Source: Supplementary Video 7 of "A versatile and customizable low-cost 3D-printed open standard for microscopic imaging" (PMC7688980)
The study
The authors design UC2, a toolbox of 3D-printed cubes holding lenses, lasers, cameras and other parts, build several kinds of microscope from it, and try them on biological samples.

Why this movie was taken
It is a time-lapse test of the laser-based, infinity-corrected fluorescence microscope (100x oil objective, NA 1.25) with an inexpensive Raspberry Pi colour camera. The sample is fixed, so not living, E. coli, free in aqueous suspension at room temperature. They are labelled with mCLING-ATTO 647N, a red-excited membrane dye, and lit by a 635/637 nm laser; bright signal (shown in grey) is dye fluorescence. The laser intensity was raised from the software during the experiment; when is not stated here. After a title card there is a single panel, with a clock at lower left (no unit printed; probably seconds) and a 5 µm scale bar. Imaging was at about 1 frame per second for roughly 10 min.

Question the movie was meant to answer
Can this microscope follow individual labelled bacteria over time, and how do their position, movement and brightness behave during the recording?

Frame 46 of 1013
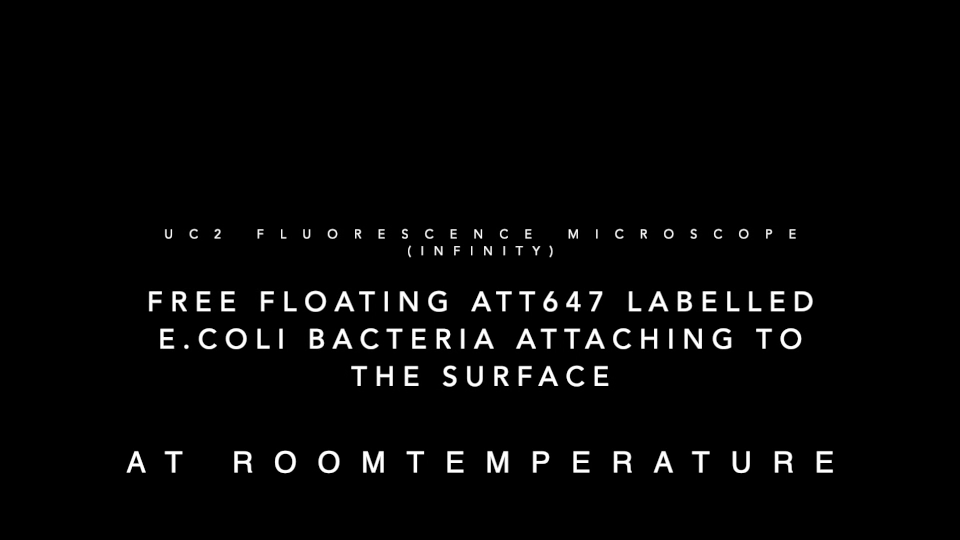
The system is a suspension of fixed *E. coli*, Gram-negative rods typically about 1 µm wide and a few µm long. Their envelope consists of an outer membrane, a thin peptidoglycan wall and an inner membrane. mCLING carries a lipid-like anchor and positive charges that hold it in membranes, and in Gram-negative cells it probably sits mostly in the outer one, so ATTO 647N should report the cell envelope rather than metabolism or gene activity.

A living *E. coli* can swim by rotating flagella powered by its proton gradient, but fixation cross-links its proteins and ends that. Any movement here must be passive: Brownian jostling and tumbling, sedimentation or flow. Attachment would likewise be physical, with van der Waals and electrostatic forces holding a cell that drifts against the glass; no growth or adhesin production can follow. A captured cell should lose its wandering first and perhaps keep pivoting about one contact point. Brightness will mix dye content, focal depth, photobleaching and the raised laser power, so a brighter cell is not a more active one.

No bacteria are visible yet: this frame is a title card announcing free-floating cells "attaching to the surface" at room temperature. That is the authors' description, still to be tested against the cells themselves.

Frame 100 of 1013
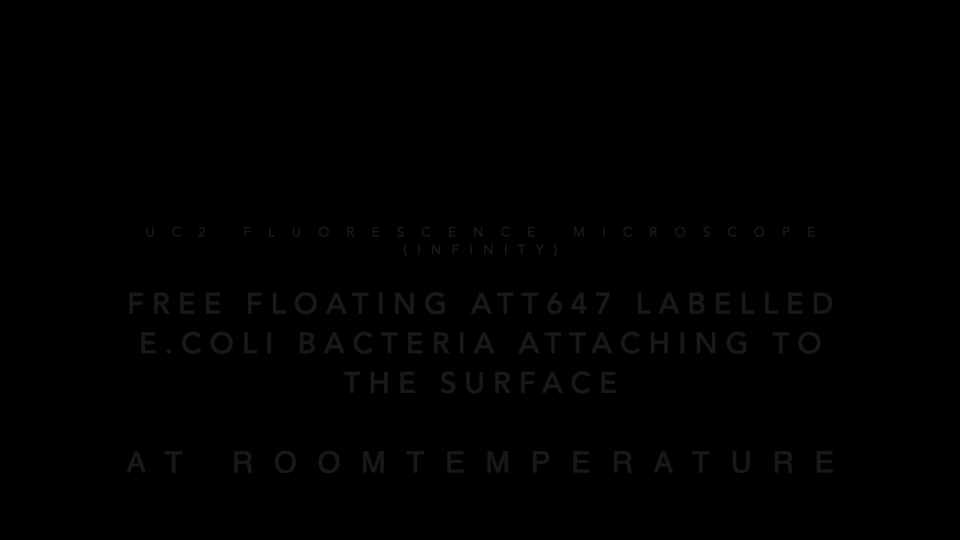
The bacteria have still not appeared, so this interval says nothing about their position, movement or brightness. The title card only fades toward black, and that dimming is an edit, not ATTO 647N bleaching or a change in laser power.

The first view of the cells will need careful reading, because recording need not begin when the suspension met the glass. Cells that are already still could have settled earlier, and would not count as attachment seen here. For a free rod of this size in water, Brownian motion typically gives a root-mean-square displacement of somewhat under a micrometre per second along each axis, and turns it by tens of degrees. At about one frame per second, a loose cell should therefore visibly shift and reorient between images, whereas a firmly held one should repeat its position and angle. That contrast is the test of the authors' word "attaching".

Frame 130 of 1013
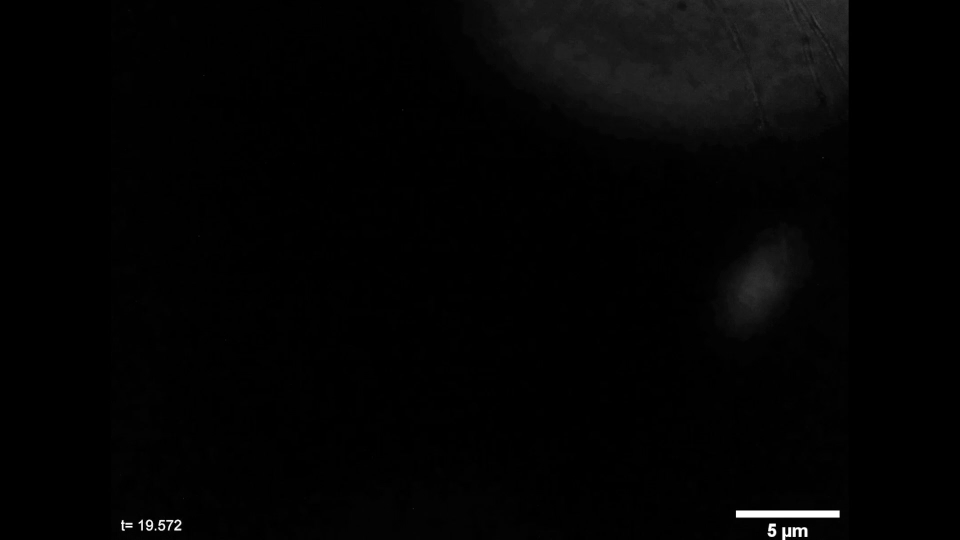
The bacteria are now visible and still free in suspension, with none seen held at the surface. The first dark view does not show that the glass was bare: at t = 3.7 a bright cell and a huge, faint, dark-centred ring appear together in mid-field, so the view or focal plane probably changed and settled cells could simply have been out of focus. The bright cell then crosses to one side and leaves by about t = 14, covering about 10 µm from t = 4.7 to 9.3. If the clock is in seconds, that is just over 2 µm/s in a steady direction. Brownian motion alone would usually give only about 2 µm per axis over such an interval, so liquid flow or sample drift probably carries it, with diffusion superimposed. The faint ring creeps the same way far more slowly. The cell's outline changes from round to oblong, consistent with a rod tumbling, though a change in focal depth could contribute.

Between t = 18.6 and 19.6 the whole scene is replaced: the ring vanishes, and a dimmer rod-like cell and a huge faint disc appear already inside the field. So abrupt a change probably reflects a stage or focus move rather than the arrival of two cells. The disc is probably a labelled cell far from focus, and the rod's low brightness may also mean depth rather than less dye.

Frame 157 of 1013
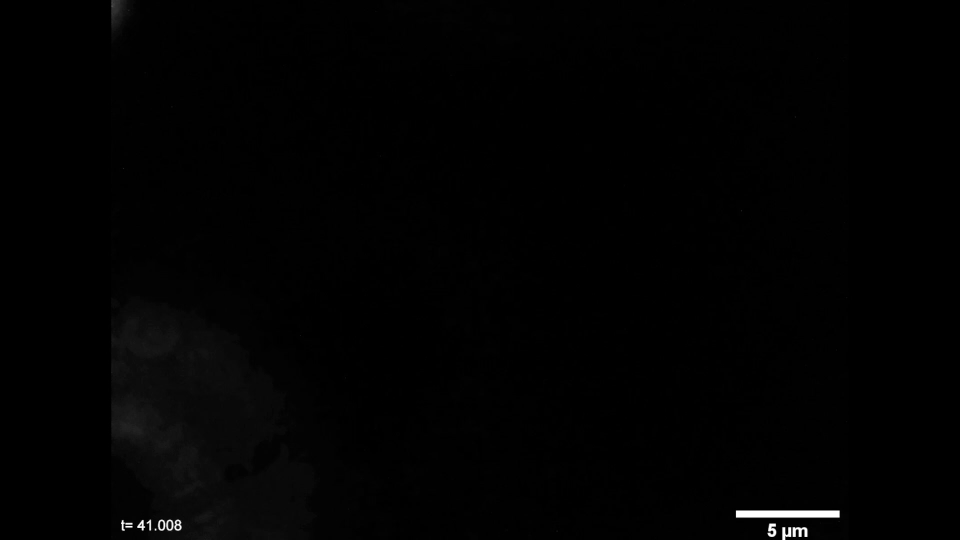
The suspended bacteria are still being carried passively, and none attaches in this interval. The second rod travels nearly the full field toward the side where the first one left, slowing from about 3 µm/s to roughly 1 µm/s, taking clock units as seconds. The shared direction strengthens the case for transport by flow or drift. The faint defocused disc seems to shift much less, so water moving at different speeds at different depths probably explains this better than whole-sample drift.

The rod turns from oblong to a pointed wedge and then a wide fan, as expected if it tips so that one end lies farther from focus, though lens aberrations may add to the asymmetry. By t = 34.5 its signal saturates. Defocus spreads light but should not add it, so uneven laser illumination, a power increase or a clump could contribute. By t = 41 only a trace remains at the edge. Another faint defocused cell, probably deep, has meanwhile drifted slowly toward the same side of the field, more than 10 µm from the departing rod, and grows clearer there.

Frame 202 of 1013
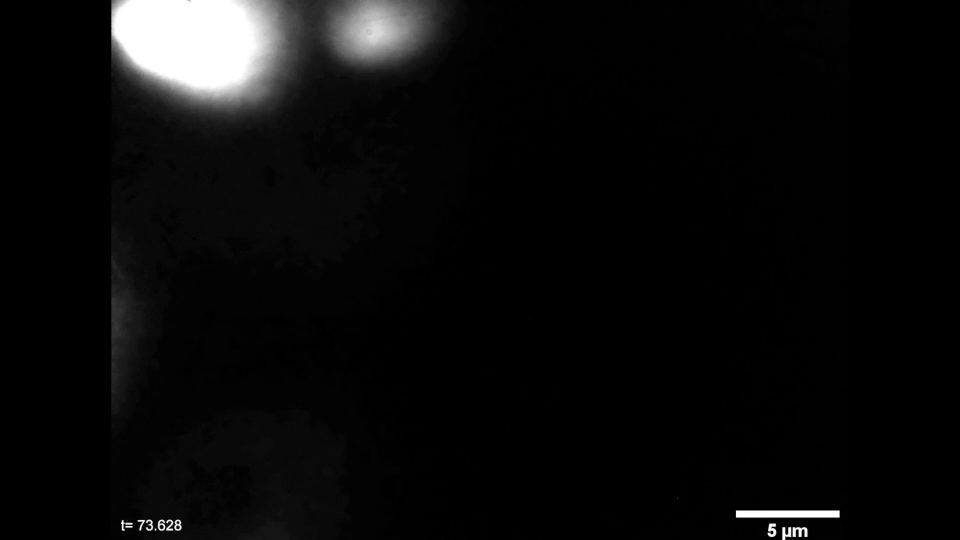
The fixed cells are coming into focus rather than arriving at the surface. The faint deep cell lingers near one edge and fades by t = 52. The view then changes abruptly several times between about t = 58 and 66: a bright cell or clump and a huge faint ring, over 20 µm wide, are suddenly inside the field by t = 63.4, stay almost still to 64.3, then jump together by roughly 15 µm by 66.2 with their spacing preserved. A common jump in one interval, with near stillness before and after, fits a stage move far better than flow, so it says little about how cells travel in the liquid.

From t = 69 the ring shrinks step by step around one spot and by t = 73.6 has collapsed into a compact cell, so the ring was that cell far from focus and its dark centre was not a view inside the envelope. The saturated neighbour shrinks and flattens toward a rod over the same steps, and another defocused patch sharpens too. Several cells at different positions sharpening together means that the focal plane moved. Neither of the pair wanders far meanwhile, but so short a stay does not establish attachment.

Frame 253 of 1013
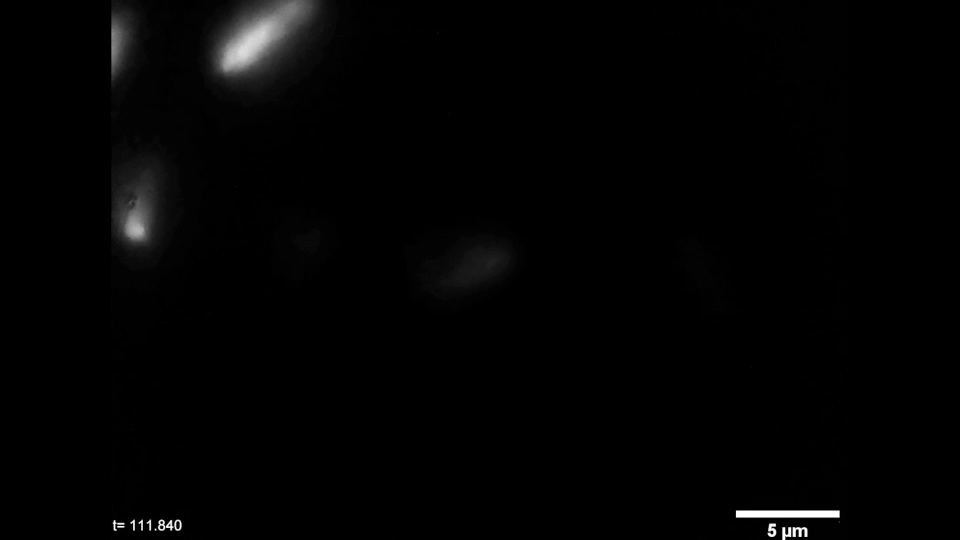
At least one bacterium now seems held for a while: a blurred cell far from the bright pair keeps its place and two-lobed outline from about t = 76 to 109, much longer than a free rod should. It is probably stuck at the surface, or in a clump, though out of focus. Because it stays put, whole-sample drift cannot explain its neighbours' motion here. The saturated cell comes into focus as a rod and swings by tens of degrees while shifting a few micrometres. The rod beside it also slips in and out of focus and creeps about 6 µm toward it. Both therefore look like loose cells, perhaps hindered near the glass.

The held cell dims without moving, to about a fifth of its brightness between t = 79 and 104, which fits bleaching of ATTO 647N or a slow focus change; saturation would hide similar fading in the bright rod. Between t = 109 and 110.9 it is gone and a different arrangement is in view at once. So abrupt a replacement suggests a stage or focus shift rather than detachment, and lasting attachment is unproven.

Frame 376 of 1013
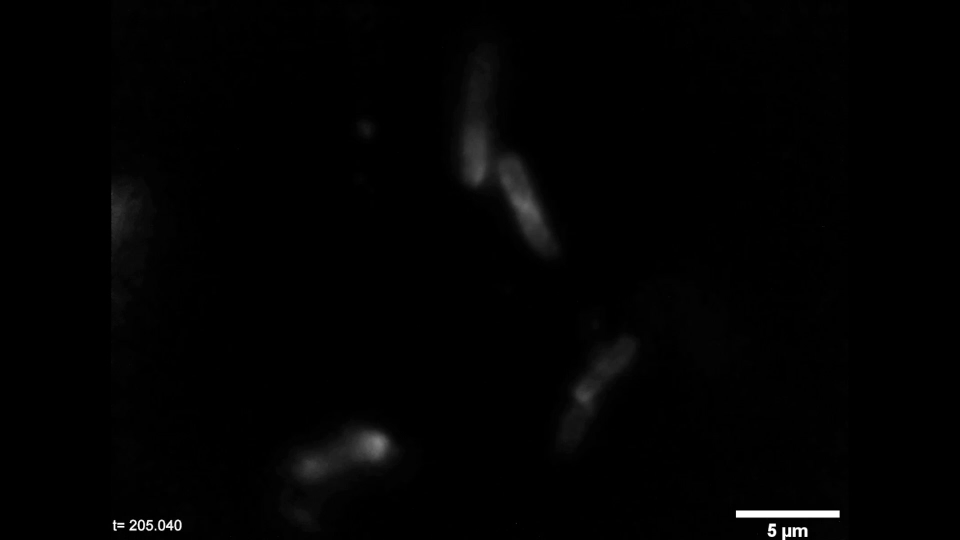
Several fixed bacteria are now held at the surface, and one is tethered by a single pole. Three rods or joined rods keep their place and angle from about t = 130 to 201, which a free cell could not do. The upper rod keeps its lower end nearly fixed while its other end swings back and forth by roughly 20-25°, as expected for Brownian pivoting about one adhesive contact. By t = 205 its free end blurs and may have tipped off focus, although a focus shift also blurs the bright-poled cell.

The field changed abruptly once more near t = 112-114, bringing these cells in as blurs that sit still from about t = 117 and sharpen together between 127 and 130. The authors' stage and focus moves therefore probably revealed them, and their attachment was not captured. The empty first view could not rule out settled cells. Meanwhile a defocused cell passes the held ones at about 0.3-0.4 µm/s, sharpening briefly to a rod near t = 184 and carried by diffusion, weak flow or both. A second one drifts in at the opposite edge after t = 194 and nears the lower-right pair.

Brighter rims fit envelope labelling. Bright bands partway along two rods may be division septa preserved by fixation, or end-to-end contacts.

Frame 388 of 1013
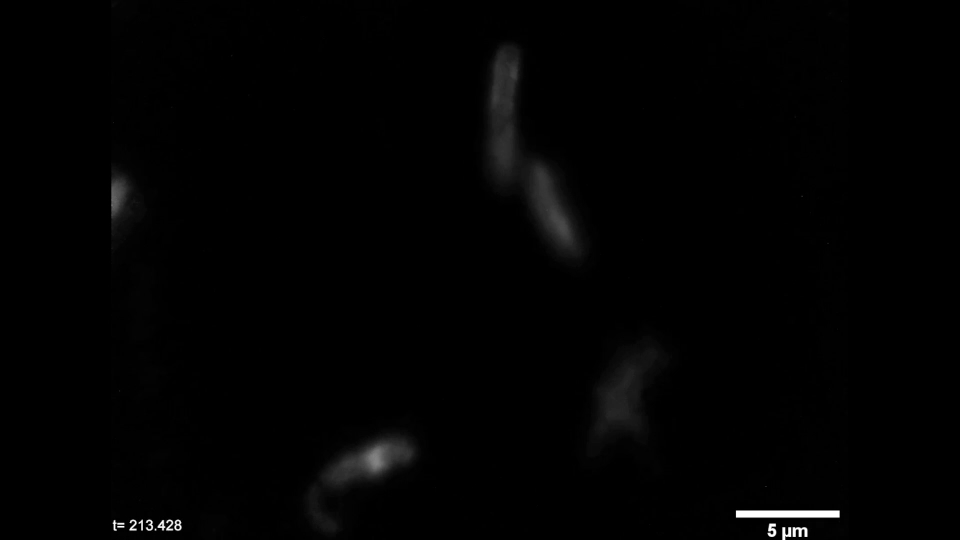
The held bacteria keep their arrangement while a loose cell drifts across the lower-right pair, and the upper rod's free end now looks tipped away from the surface. Until t = 210.6 the upper rod's lower end is sharp and the far end faint; by t = 213.4 this reverses, while the rod beside it blurs. One shift in focal depth explains both changes if the rod is tilted, supporting my guess that it had tipped out of focus. Its angle changes by only a few degrees, so little pivoting shows here.

The cells also shift together, by nearly 1 µm about t = 207 and by about 1 µm more after t = 210.6. This is sample or stage drift accompanying the focus changes, not detachment. The visitor, faint and defocused, closes on the lower-right pair until their signals merge into an X by t = 213.4. That is overlap in projection; capture is not shown.

Before blurring, the rod next to the tethered one, about 5 µm long, shows a narrowed waist with mCLING signal across it. That favours a cell fixed during division, though two touching cells remain possible. In the "bright-poled" cell the brightest patch moves from the pole to partway along as focus changes, so it may be a focus effect rather than a septum. The faint curved tail at its other end could be another cell or membrane debris.

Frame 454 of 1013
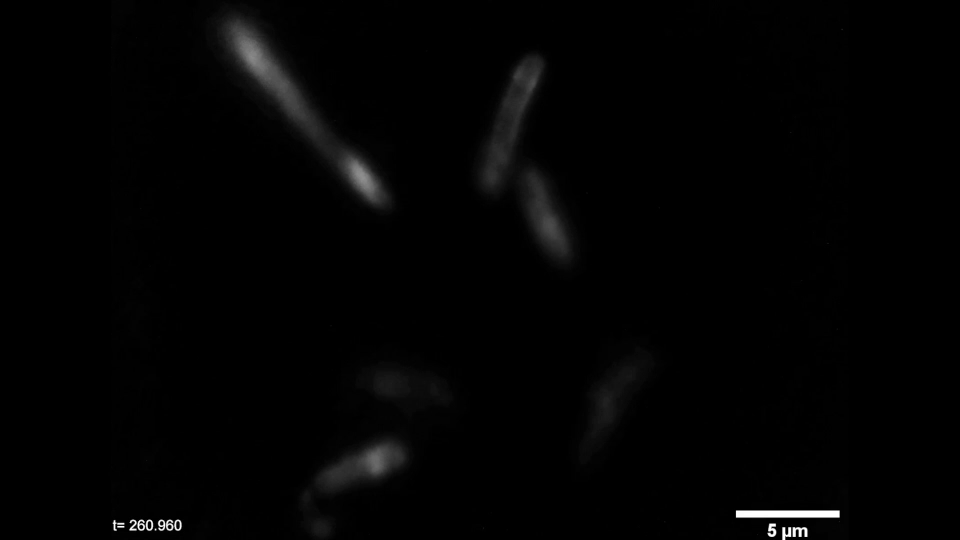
The held bacteria remain anchored while weak flow carries others past. From t = 228 to 261 the upper rod swings by about 20°, its free end moving several times farther than its lower end relative to its neighbours. That fits tethering at the lower pole, with a contact that still lets Brownian motion or flow turn the cell.

One loose cell crosses diagonally from t = 221 to 261 at a fairly steady 0.6-0.7 µm/s, too directed for diffusion alone, changing orientation as it goes. At t = 246 it overlaps the waisted rod beside the tethered one, then moves on, so it was not captured. The other cell that had merged with the lower-right pair also separated from it by about t = 220.

A second arrival, about 12 µm long with a narrowing before its brighter tip, may be a filament that grew without dividing before fixation, or cells joined end to end. It first saturates the camera while the held cells do not brighten, arguing against a laser-power step. The arrivals may be less bleached than the long-illuminated held cells, though focus and uneven light also contribute.

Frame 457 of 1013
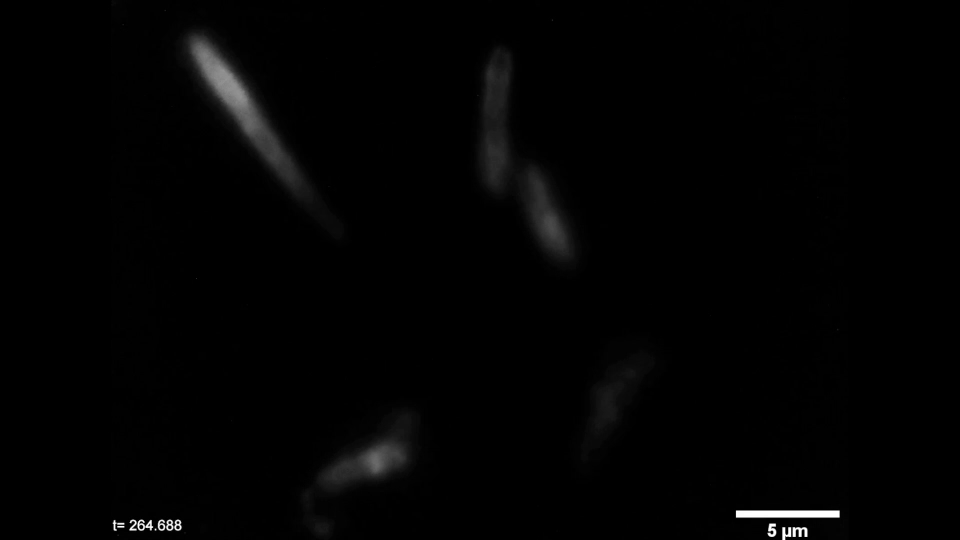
Weak flow is probably pushing the long bacterium sideways while the tethered rod swings on its anchor. The 12 µm cell or chain drifts mostly broadside by about 2 µm in 3.7 clock units, more than diffusion would usually give, yet turns only a few degrees. A long rod resists rotation strongly, roughly with the cube of its length. As one end dims, the other brightens with little change in projected length, so a slight tilt through focus is likely. The bright tip and narrowing I noted earlier have vanished, so they were probably effects of focus or overlap, not evidence of a division site or cell junction.

The upper rod swings about 18°, mostly in the first step. Its free end moves with the filament's sideways drift, though Brownian pivoting could do the same.

The loose cell that passed the waisted rod now moves toward the single held rod, briefly sharpens, then apparently overlaps it, leaving a faint projection. This could be contact or a pass at another depth; capture is not yet shown.

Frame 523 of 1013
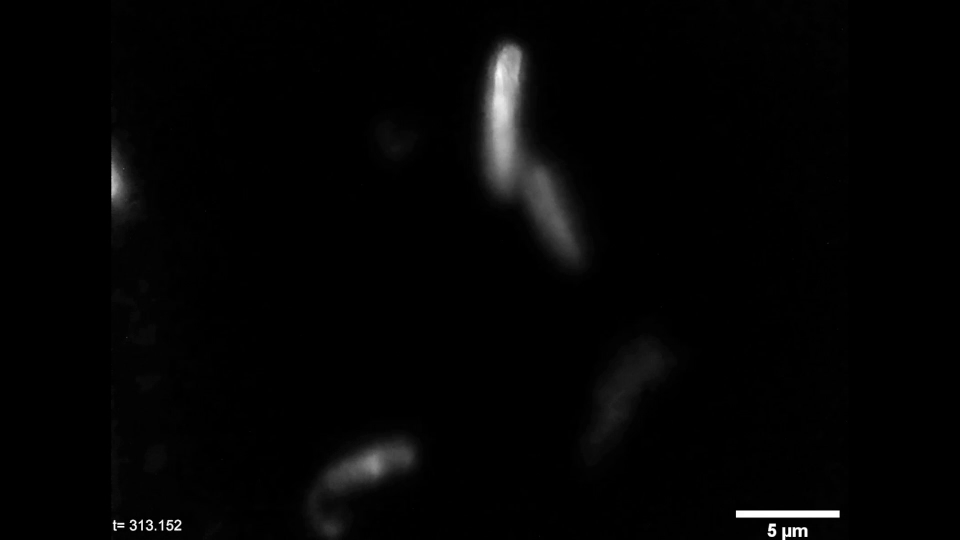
The held bacteria stay anchored while weak flow sweeps free ones past, and one more apparent contact proves transient: the projection on the single held rod is gone by t = 273, so that loose cell was not captured. The long filament or chain travels about 14 µm in 33 clock units, roughly 0.4 µm/s, turning some 40° (mostly between t = 273 and 288) before leaving. Such a turn is large for Brownian rotation of so long a rod, so shear or contact with the glass probably helped.

The filament dims as it goes, through bleaching, defocus or both. A saturated newcomer then passes along the same side, so dim illumination there is unlikely to be the whole cause.

The tethered rod hardly pivots, staying within about 5°. Between t = 312.2 and 313.2 the signal then jumps without any cell moving: about eightfold at the tethered rod's free end, grading to roughly 1.5-2-fold in the more distant held cells, while a dim stationary speck near the tethered rod lights up too. A rise graded smoothly across separate cells fits a change of excitation caught partway, or uneven light, rather than a fresh cell lying on the rod.

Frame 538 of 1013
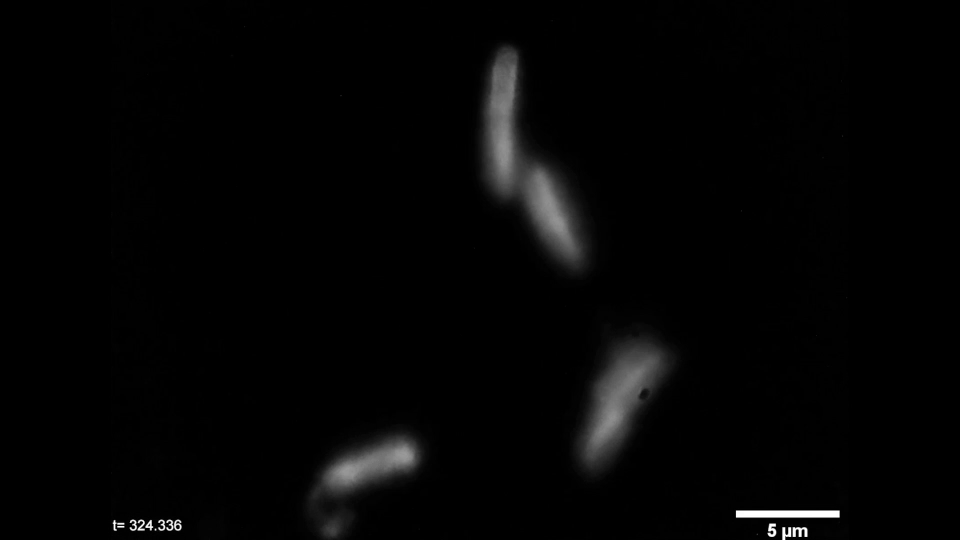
The held bacteria stay anchored while their excitation changes. Between t = 313.2 and 315.0 all of them brighten, most to saturation, without moving, as expected if the laser power was raised. Fixed cells cannot take up or make dye this fast. The upper rod's earlier brightening was probably the start of this rise, reaching its part of the image first, because the rod keeps single-cell width and no second cell emerges. The dim curved tail, which never saturates, ends some fifteen times brighter than before.

The ATTO 647N signal then stays high until about t = 319.7, when the tail has lost only about 15%, and falls to roughly a quarter to a third by t = 324.3, after which it levels off. The fall comes in steps and in the same proportion in every cell, including unsaturated ones. Bleaching after one power step should be steepest at once and slow gradually, so this drop is probably a reduction in laser power or camera gain. The cells still end about three to six times brighter than before the jump.

The upper rod scarcely pivots over these 11 clock units, so it may have gained a second contact. The dark dots over the lower-right cell are probably dust on the sensor, not gaps in the envelope.

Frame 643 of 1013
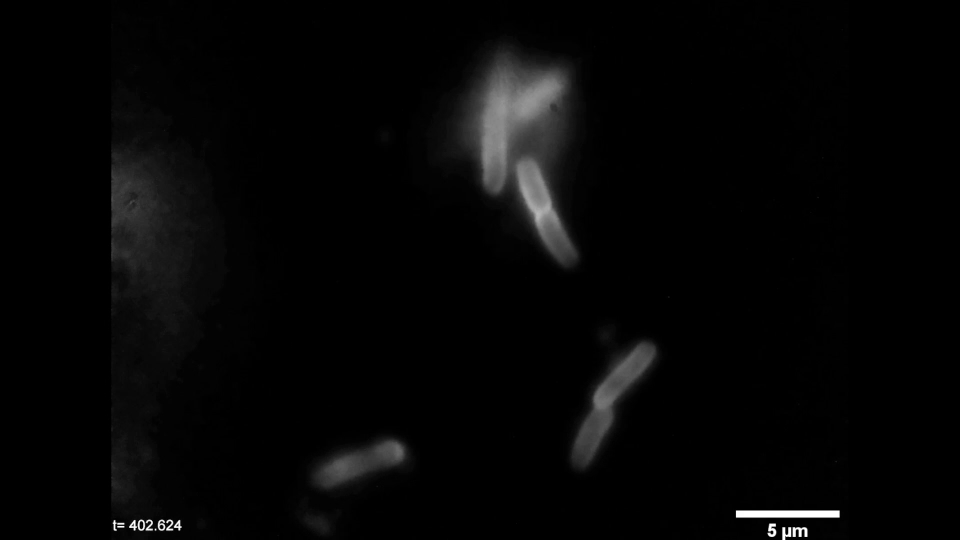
The held bacteria stay in place and, once focus sharpens abruptly after t = 340, reveal more of their envelope. mCLING outlines the rods and crosses the waist of the middle rod, which divides about 5.6 µm of length nearly in half. The lower-right "rod" is really two rods meeting at a bend, with bright membrane at the junction. Both pairs are probably sister cells fixed late in division, when E. coli is known to draw its envelope inward; the offset junction also allows two separate cells in contact.

From t = 350 to 402 the middle pair fades gradually while its outline stays sharp, which fits ATTO 647N bleaching better than defocus. The tethered rod, nearly still until about t = 350, pivots again: it leans to about 24° near t = 358-363, then swings back close to upright, its lower pole moving far less. That argues against a lasting second contact. Its lower end is usually sharper than its free end, so it still looks tilted.

Defocused cells keep passing through the suspension, one of them over the tethered rod near t = 364-370. At t = 402 another overlaps that rod, and its light probably causes the rod's apparent brightening; capture is unproven.

